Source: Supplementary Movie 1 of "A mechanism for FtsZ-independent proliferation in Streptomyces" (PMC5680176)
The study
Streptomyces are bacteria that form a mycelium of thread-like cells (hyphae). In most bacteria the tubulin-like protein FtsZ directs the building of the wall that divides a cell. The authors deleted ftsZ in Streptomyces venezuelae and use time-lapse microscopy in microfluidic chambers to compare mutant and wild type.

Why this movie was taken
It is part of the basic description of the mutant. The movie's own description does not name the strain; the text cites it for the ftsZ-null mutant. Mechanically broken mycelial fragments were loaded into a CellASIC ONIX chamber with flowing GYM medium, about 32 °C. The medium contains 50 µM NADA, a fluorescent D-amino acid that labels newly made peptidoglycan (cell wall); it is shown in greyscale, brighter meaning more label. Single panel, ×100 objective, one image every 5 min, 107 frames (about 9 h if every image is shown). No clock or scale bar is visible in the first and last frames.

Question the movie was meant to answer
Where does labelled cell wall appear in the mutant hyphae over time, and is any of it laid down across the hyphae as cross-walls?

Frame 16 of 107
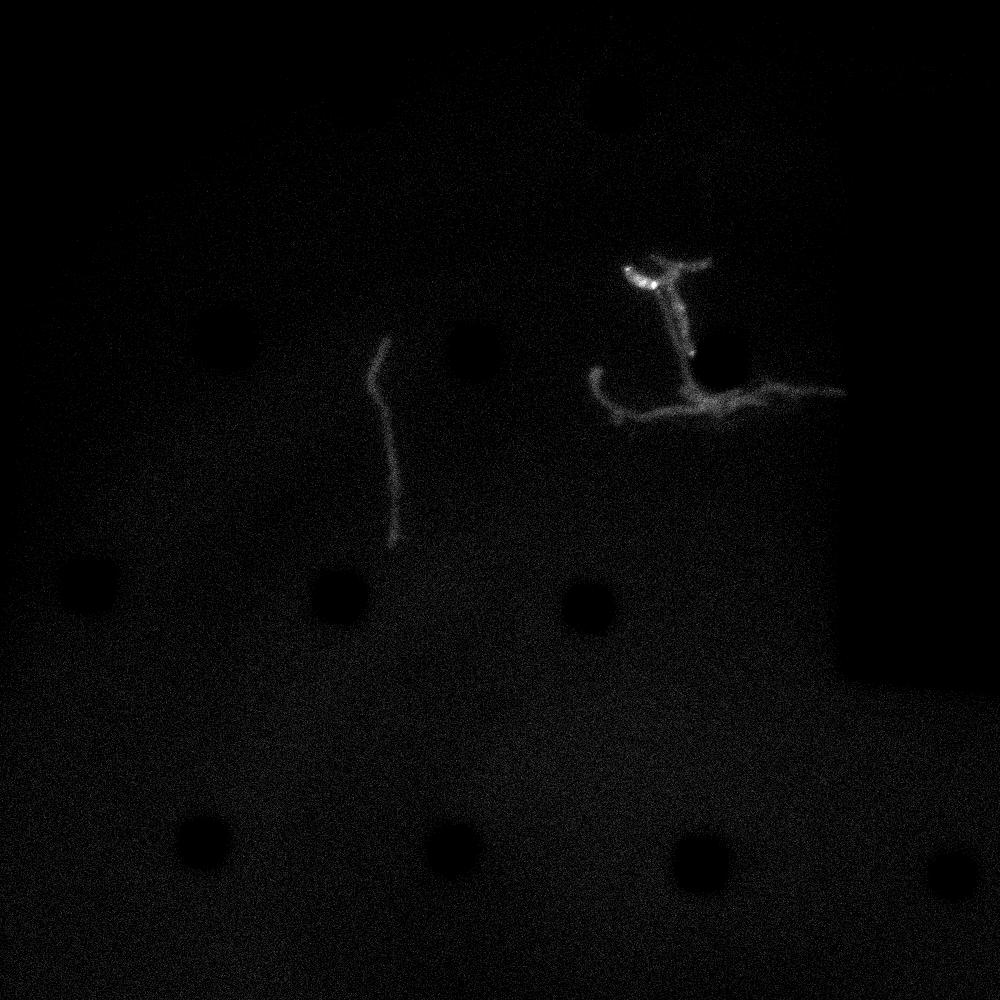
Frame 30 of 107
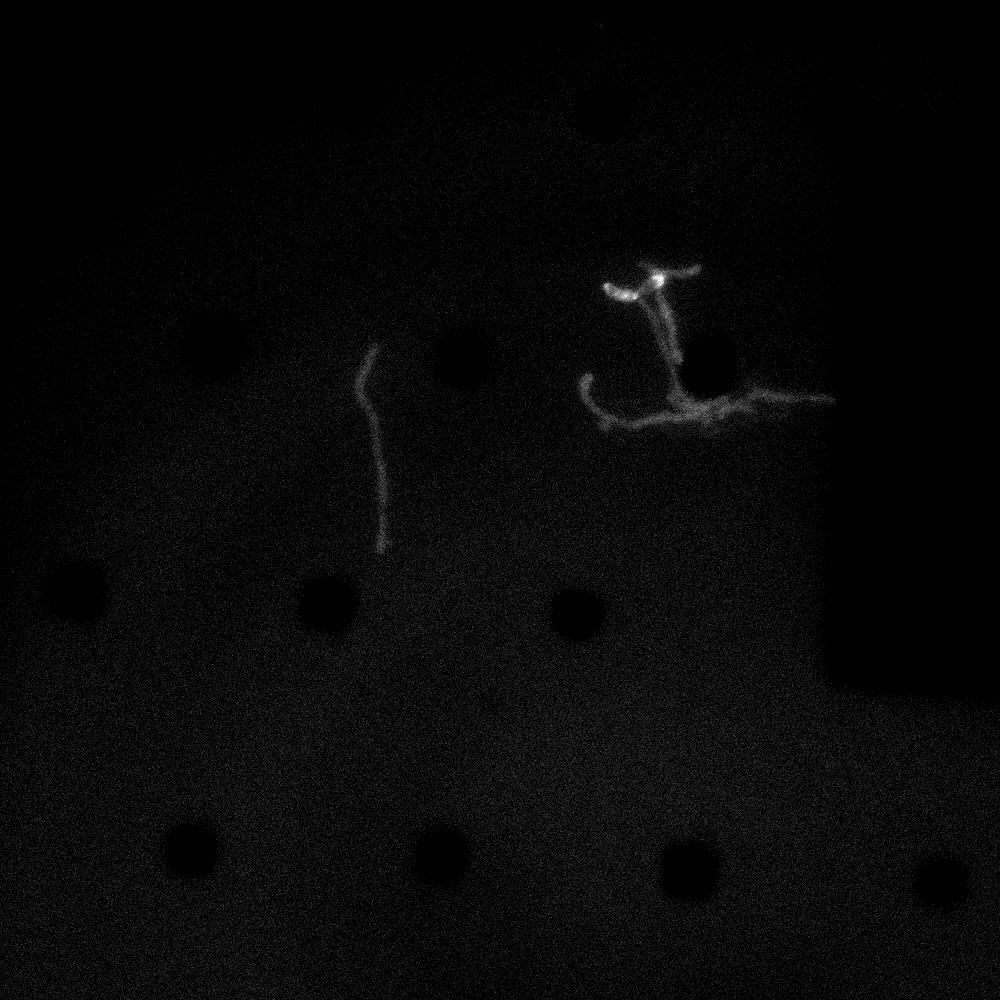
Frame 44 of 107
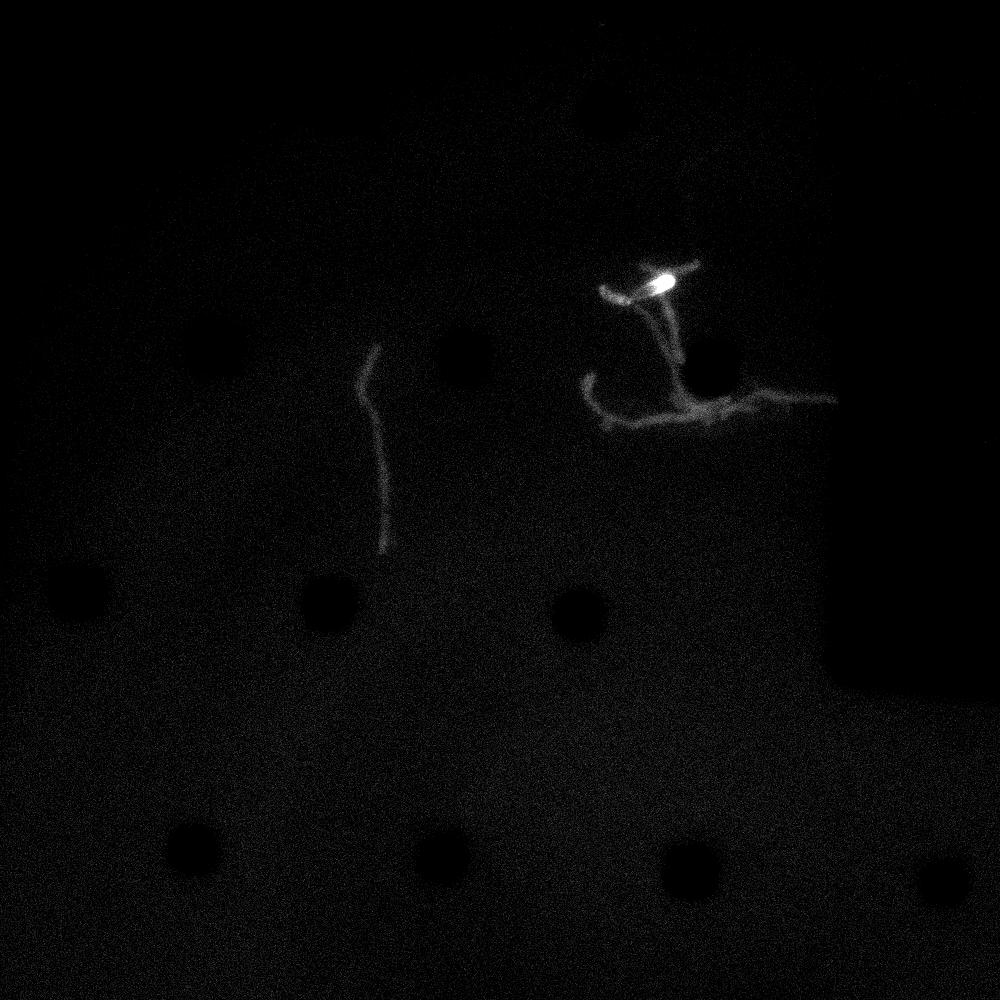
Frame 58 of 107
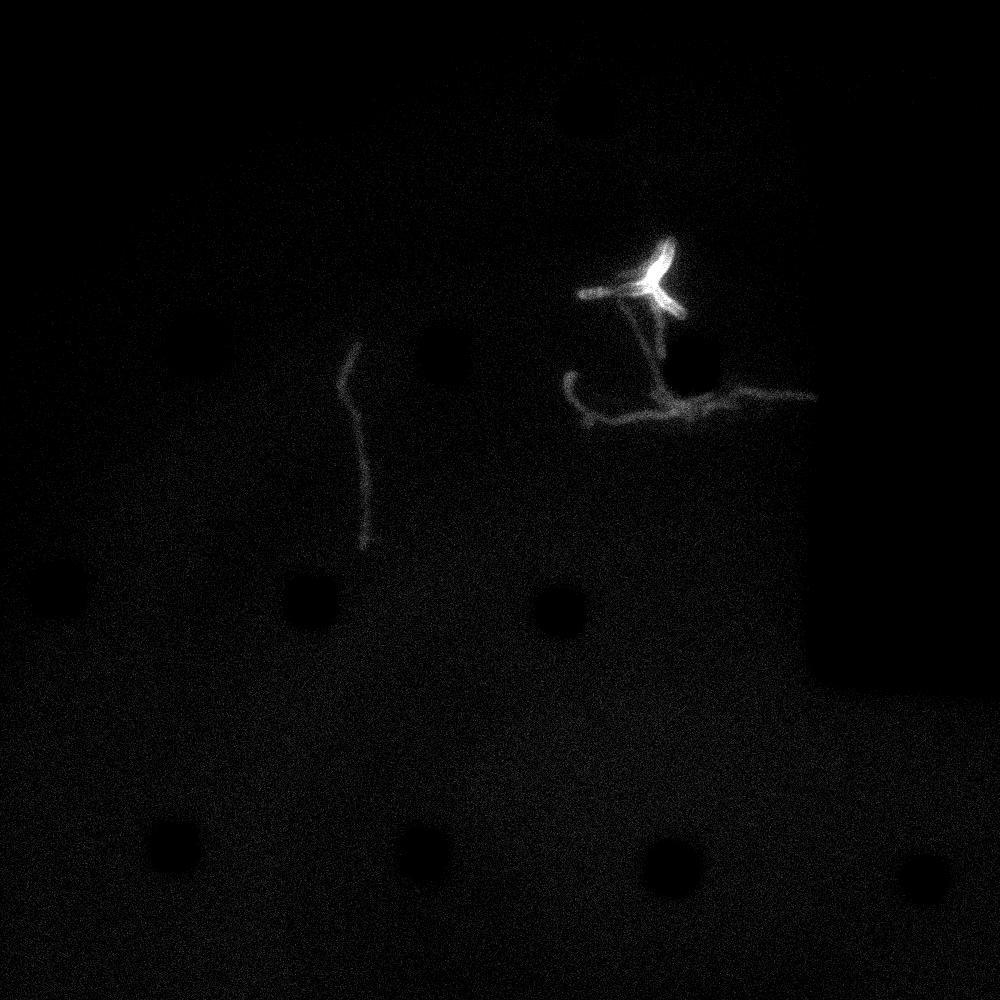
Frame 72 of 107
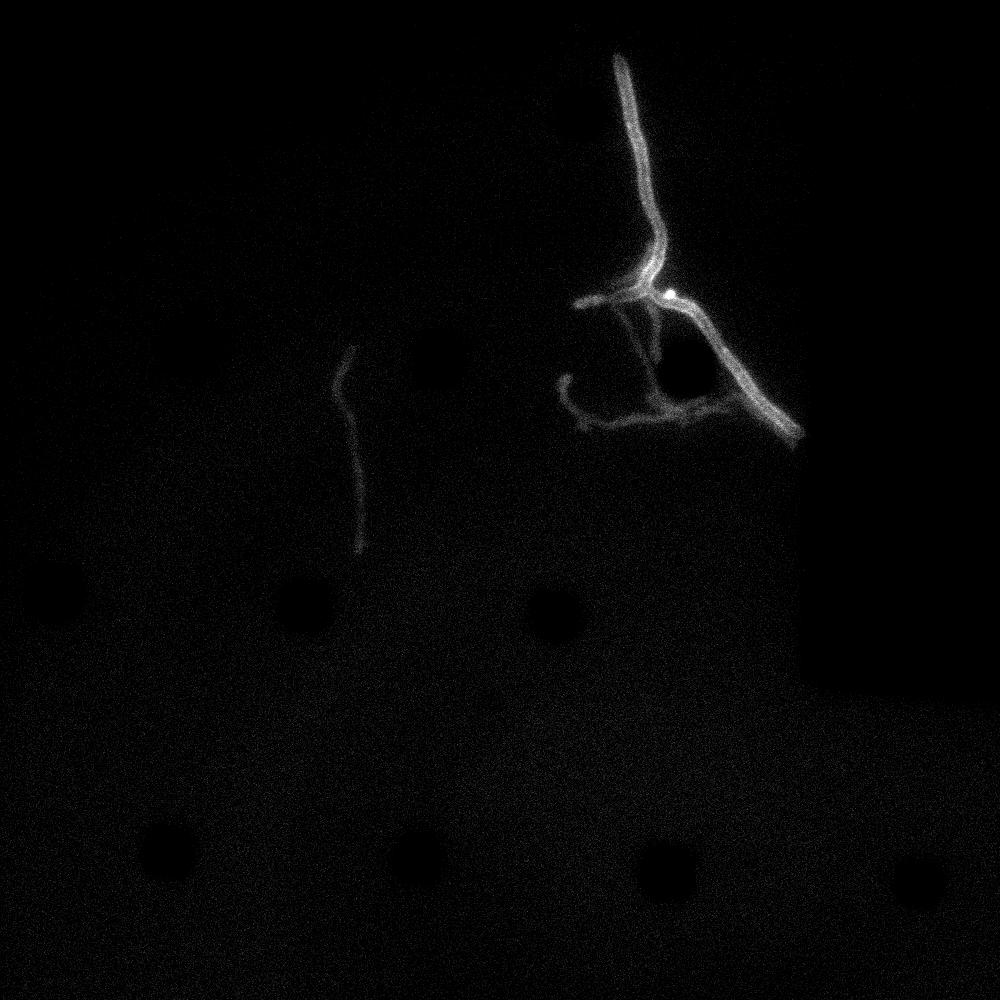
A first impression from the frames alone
Only a short stretch at a branch point survives and restarts, while every attached hypha stays inert. Seen: a compact NADA focus appears at the branch point by about frames 25-28, intensifies, becomes a thick outgrowth by frame 44 and forks by frame 58. The paired hyphae below it, the basal network and the isolated fragment never elongate from their ends. Established: sheared hyphae without cross-walls should lose their contents along their whole connected length. Inference: something closed off a very small volume at the branch point without FtsZ, so branch junctions may be favoured places for resealing and the source of new individuals. Candidates are a wall plug, a membrane partition, pinched or collapsed cytoplasm, or a seal that predates the shearing. One case cannot show a preference for branch points.

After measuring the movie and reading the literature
Surviving scrap at a branch restarts growth
In one broken tangle of Streptomyces threads that cannot build cross-walls, one very short piece beside a branch-like junction regrew while the stub next to it suddenly filled with dye, perhaps because it burst; the paper already argues that branch points are where such survivors seal.

Needed but impossible here: proof that the survivor was sealed and its neighbours dead. The movie has only a wall label, and the evidence is one fragment.

When a mycelium without cross-walls is sheared, its contents should drain along the whole connected length, so a survivor needs explaining. The movie shows one. Beside a junction in a branched fragment, wall label rises at one spot from about frame 23 and is unmistakable by frame 28. The spot is at the end of a link about three hyphal widths long. It swells, splits into two tips at about frames 47-53, and these found the colony. The basal hyphae do not extend, although their label creeps up slightly.

The first reader's 'every attached hypha stays inert' misses a second event. Across a narrow neck lies a stub. A spot of label builds at that neck over frames 9-13, then the whole stub doubles in brightness in one interval while seven other regions, including the link, do not step. Its cross-section changes from outlined to filled and it then fades. One of three fragments in Supplementary Movie 3 does likewise and never grows. The simplest reading is an intact pocket that burst. Against that, the stub did not measurably shorten, and the width measure in Movie 3 did not fall.

If it was lysis, stub and link were separate pockets by frame 14. What closed them is unseen. Whether the place is a true branch site is also doubtful: as the focus grows, stub and link shift 10-14 px while the neighbouring bar and paired hyphae stay put, so the link may be a small fragment lodged in debris and restarting from its pole. The paper's own counts make polar restart common (61 of 128), with 26 of 128 in complex patterns such as bulging, and free fragments in Supplementary Fig. 7 restart from ends or several sites.

The broader claim is not new. The source paper says survivors usually lie around branches and that these seem preferred sites of resealing, shows it under lysozyme in Fig. 3, Supplementary Fig. 5 and Supplementary Movie 20, and draws the model in Fig. 5. Movie 1 is cited only for absence of cross-walls. Cross-membranes remain a proposed alternative seal that the source authors dispute.

Verdict: the restart is real; uniform inertness is wrong in one detail; a branch-point preference cannot be drawn from 1 of 1 and is already the paper's conclusion.

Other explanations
1. The link, with the stub, is a separate small fragment lodged in debris, so the 'branch point' is only an overlap (about 0.35). For: between frames 24 and 36 the stub is pushed 10 px down and 14 px left while the bar and the lower end of the paired hyphae move 1 px or less; the bar later swings independently; poles are common restart sites in the paper (61 of 128 poles, 35 of 128 multiple sites). Against: stub, neck, link and left thread stay joined through frame 73.
2. Attached hyphae alive but dormant (about 0.05 for the basal network). Against: no elongation through frame 70. Its small rise in label means it is not strictly excluded.
3. Stub filling is active wall synthesis (about 0.15). For: label was already rising at the neck, and no shortening. Against: whole-length doubling in one 5-min interval, filled profile, then fading.
4. Exposure, display or focus artefact (under 0.03): 7 other regions do not step.
5. Membrane partition as the seal: untested; proposed in PMC4909990, disputed by the source paper.

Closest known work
PMC5680176 (opened): nearest. Same mutant and same conclusion, survival and resealing around branches, then bulge or branch regrowth. Differs: its branch survivors come from lysozyme pulses and are mostly in phase contrast, bounded by a tip and a branch site. Left as new: one sheared-fragment case in wall label, with a neighbouring pocket filling abruptly.
PMC4909990 (opened, keyword passages): cross-membranes as FtsZ-independent partitions that could stop ftsZ-null hyphae 'bleeding' to death; no filming of branch-point restart in those passages.
PMC8748795 (opened, keyword passages): frequent lysis in sepX mutants without cross-walls; no branch resealing in those passages.
PMC4990651 (title and abstract only): about 1 µm compartments formed by cross-membranes in young S. coelicolor hyphae.

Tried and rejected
Exposure, display or focus jump as cause of the stub's filling (other regions flat). Duplicate frames (none flagged). Length of the isolated fragment after frame 30 (fading below threshold). Area/skeleton width in Movie 3 (did not fall, noisy). Pixel-to-µm conversion (no scale bar). Branch-point restart in NADA Movies 2 and 3 (restarts from ends and sides, some as bulges). Literature on dye filling at lysis (a check gave nothing specific).

